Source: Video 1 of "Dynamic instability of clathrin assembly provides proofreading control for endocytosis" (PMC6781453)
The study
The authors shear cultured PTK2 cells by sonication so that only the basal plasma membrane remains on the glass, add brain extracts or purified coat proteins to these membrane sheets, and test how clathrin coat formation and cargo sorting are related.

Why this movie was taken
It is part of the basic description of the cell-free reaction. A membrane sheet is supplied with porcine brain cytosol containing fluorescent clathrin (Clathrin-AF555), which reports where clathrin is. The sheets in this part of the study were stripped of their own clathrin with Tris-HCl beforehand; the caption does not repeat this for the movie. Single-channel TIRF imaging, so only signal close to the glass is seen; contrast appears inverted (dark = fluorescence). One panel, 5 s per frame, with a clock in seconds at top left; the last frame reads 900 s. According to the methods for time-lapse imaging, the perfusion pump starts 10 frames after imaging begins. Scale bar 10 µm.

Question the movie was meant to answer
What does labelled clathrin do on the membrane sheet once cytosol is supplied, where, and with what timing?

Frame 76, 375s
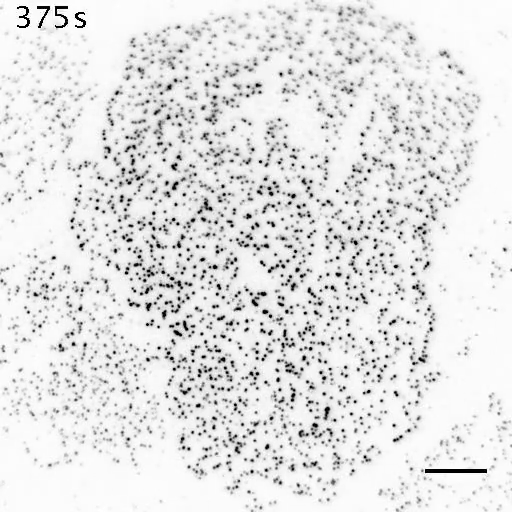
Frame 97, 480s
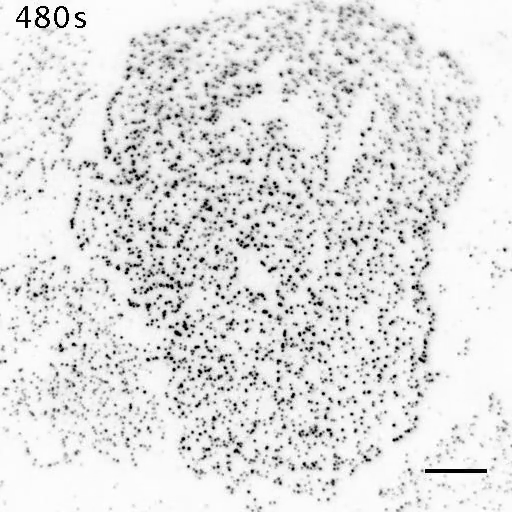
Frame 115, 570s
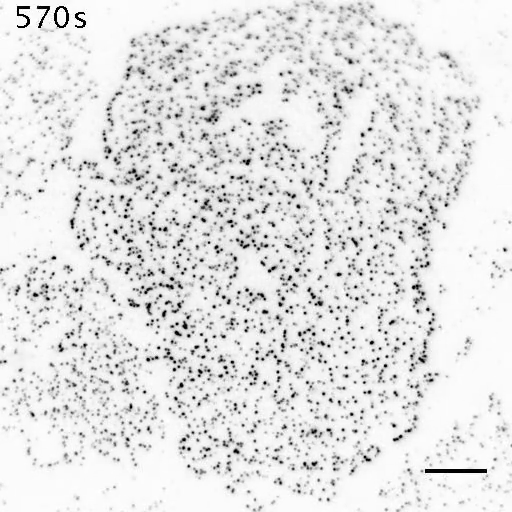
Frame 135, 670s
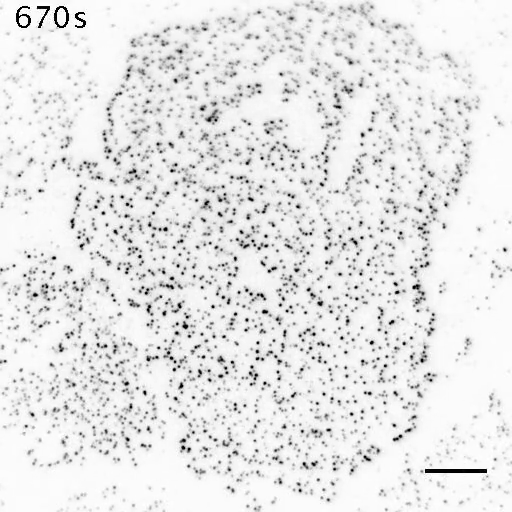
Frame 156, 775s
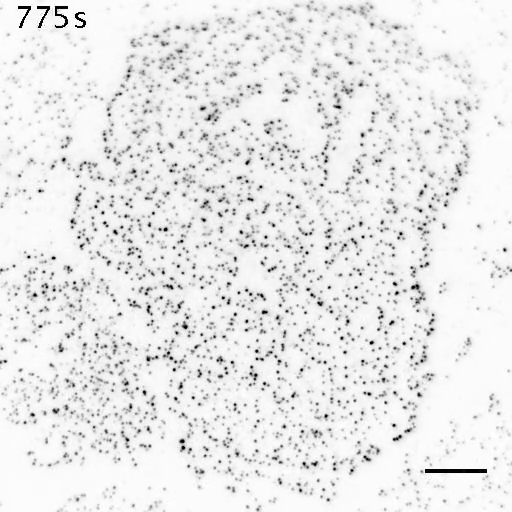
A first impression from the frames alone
Single coats switch from growth or plateau to loss at their own times while clathrin is still in the bath. Seen: the main sheet gains clathrin until about 450 s, then declines. Loss begins in some coats at 400-450 s while neighbours still grow, and some coats persist to 900 s beside emptied sites. By my notes, coats that empty first hold most of their signal for several minutes, then usually fall over about a minute, and close neighbours are hardly more alike than distant ones. The background over glass does not fall, so exhaustion of labelled clathrin is a poor explanation. Inference: each lattice may have two regimes, growth and shrinkage, with a stochastic or age-dependent switch. A race between triskelion addition and Hsc70-auxilin removal could produce this, perhaps gated by loss of adaptor or cargo contacts, so that poorly anchored coats are discarded. Vesicle release, or coats rising out of the TIRF field, remains possible. Bleaching can explain shared dimming but not this divergence.

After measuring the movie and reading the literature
Single clathrin coats fade at separate times
On one bare sheet of cell membrane, 166 of 815 measurable clathrin coats held their signal for minutes and then faded within about a minute, at times unrelated to their close neighbours; published averages suggest that actin pulls coats away from the glass, but this movie cannot show whether a coat left or fell apart.

Seen. The main sheet gains clathrin until about 440 s and loses nearly half its signal by 900 s, while signal over glass does not fall. The loss is not shared equally. Of 815 separated, unsaturated coats, 191 collapse abruptly; after removing likely tracking slips and stopping at 825 s, 166 remain, or 20%. In the uncorrected set they sit near their peak for a median of 210 s and then fall in a median of 60 s. Between 400 and 500 s, 36% of coats gain and 26% lose more than a tenth of their peak. Giving every coat the common decay produces such events in 0.1-2.9% of traces; 98-99.5% of planted losses are found. Coats within 20 pixels share an outcome no more than chance, in a test able to detect modest sharing.

Against a purely private timer. Membrane sheets differ: 34 of 77 coats are lost abruptly on one neighbouring sheet and 11 of 100 on another. My first sign that coat age sets the onset did not survive a stricter risk count, in which clock and age perform equally. The other clathrin movie shows fewer losses by 600 s (24 of 430, against 80 of 587), and transferrin-receptor puncta also vanish singly.

Cause, untested here. The deciding experiment, single-coat tracking under latrunculin or Hsc70 block with an axial reading, is not among the movies. The paper's averages argue against the proposed Hsc70-driven shrinkage: blocking Hsc70 leaves a decline that starts earlier, whereas blocking actin removes it and leaves assembly intact. The authors conclude that coats leave the thin lit layer on deep actin-dependent invaginations, and related work in this assay describes clathrin-capped tubules. Cargo declines with clathrin on average, though cargo could also disperse if a coat fell apart. Two points do not help this reading: the paper's cryo-ET shows pits only to about 100 nm, and its two long single-coat traces show no loss. Bleaching may contribute to the slow fading of surviving coats.

What is left. The nearest paper is the source itself, which already has the decline and its actin explanation but plots only averages of it. The coat-by-coat count, the fall of about a minute and the absence of neighbour coupling were not found there. Individually timed coat fates are familiar in living cells. The result is a modest addition from one sheet in one movie.

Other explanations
1) Growth-to-shrinkage switch by Hsc70/auxilin (the reader's inference), about 0.12. FOR: trace shape and separate timing fit; Hsc70-dependent triskelion exchange exists (20.3% dynamic molecules, t1/2 13 s). AGAINST: miniAuxilin3A and Hsc70K71M averages still decay, peaking earlier and ending lower than control (Fig 3H,I); latrunculin stops decay with Hsc70 left intact. Caveat: the mutants also speed assembly and strip cargo (Fig 2), so this is not a clean single-coat test.
2) Actin-driven disassembly or discard of cargo-poor coats, about 0.08. V2 sheet median does not rise as TfR puncta fade (88.7 to 87.6; 73.7 to 69.8 from 450 to 890 s), but bleaching could hide it. Cargo loss cannot separate departure from dispersal.
3) Vesicle scission, about 0.03. GTPgammaS (150 uM) is stated for endpoint assays and inferred for time-lapse; 8% of falls take <15 s, so a minority is not excluded.
4) Bleaching: cannot make the abrupt losses (0.1-2.9% under the shared-decay null); may add to survivor fading. Survivor decay correlates weakly with peak (rho 0.14) and centre position (-0.13), which is the direction bleaching predicts.
5) Clathrin exhaustion: glass signal does not fall and coats diverge. Rejected.
6) Tracking slips: about 13% of detections, removed from the 166.

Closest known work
PMC6781453 (source, opened): the nearest; same movie, same decay, actin explanation given. Left as new: only the single-coat count, shape and neighbour test.
PMC4161027 (epsin TKO, opened passages): same assay with GTPgammaS; fixed clathrin-capped tubules, actin-dependent elongation; no single-coat departure timing in the passages read.
PMC7192580 (DASC, opened passages): living cells; coats plateau with a moderate risk of acute disassembly, abortive coats a separate class. Same idea of individual risk, different system.
PMC12146748 (GAK-Hsc70, opened passages): in cells, blocking GAK-Hsc70 increases abortive pits, so rapid turnover need not use GAK-Hsc70.
PMC2731173 (pits vs plaques): search abstract only, not opened. Wu et al. 2010, the original assay, was not found by the searches; known through citations.

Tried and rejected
Age-dependent onset: suggested by the first hazard fit (age -974.2 vs clock -985.9), not upheld after removing slips and ineligible coats. Withdrawn.
Drift, repeated frames, saturation, lasting focus loss. Shared decay as cause of divergence. Higher abrupt loss at the brighter field centre: not seen, 0.16-0.30 with the lowest value at the centre. Local waves within about 20 px: not seen, with adequate power.
Unusable: membrane-hole growth (V2 about constant; V1 measure scales with the falling mean); spot shape during loss. A check failed and was repeated as a check. A last search found no direct single-pit match.

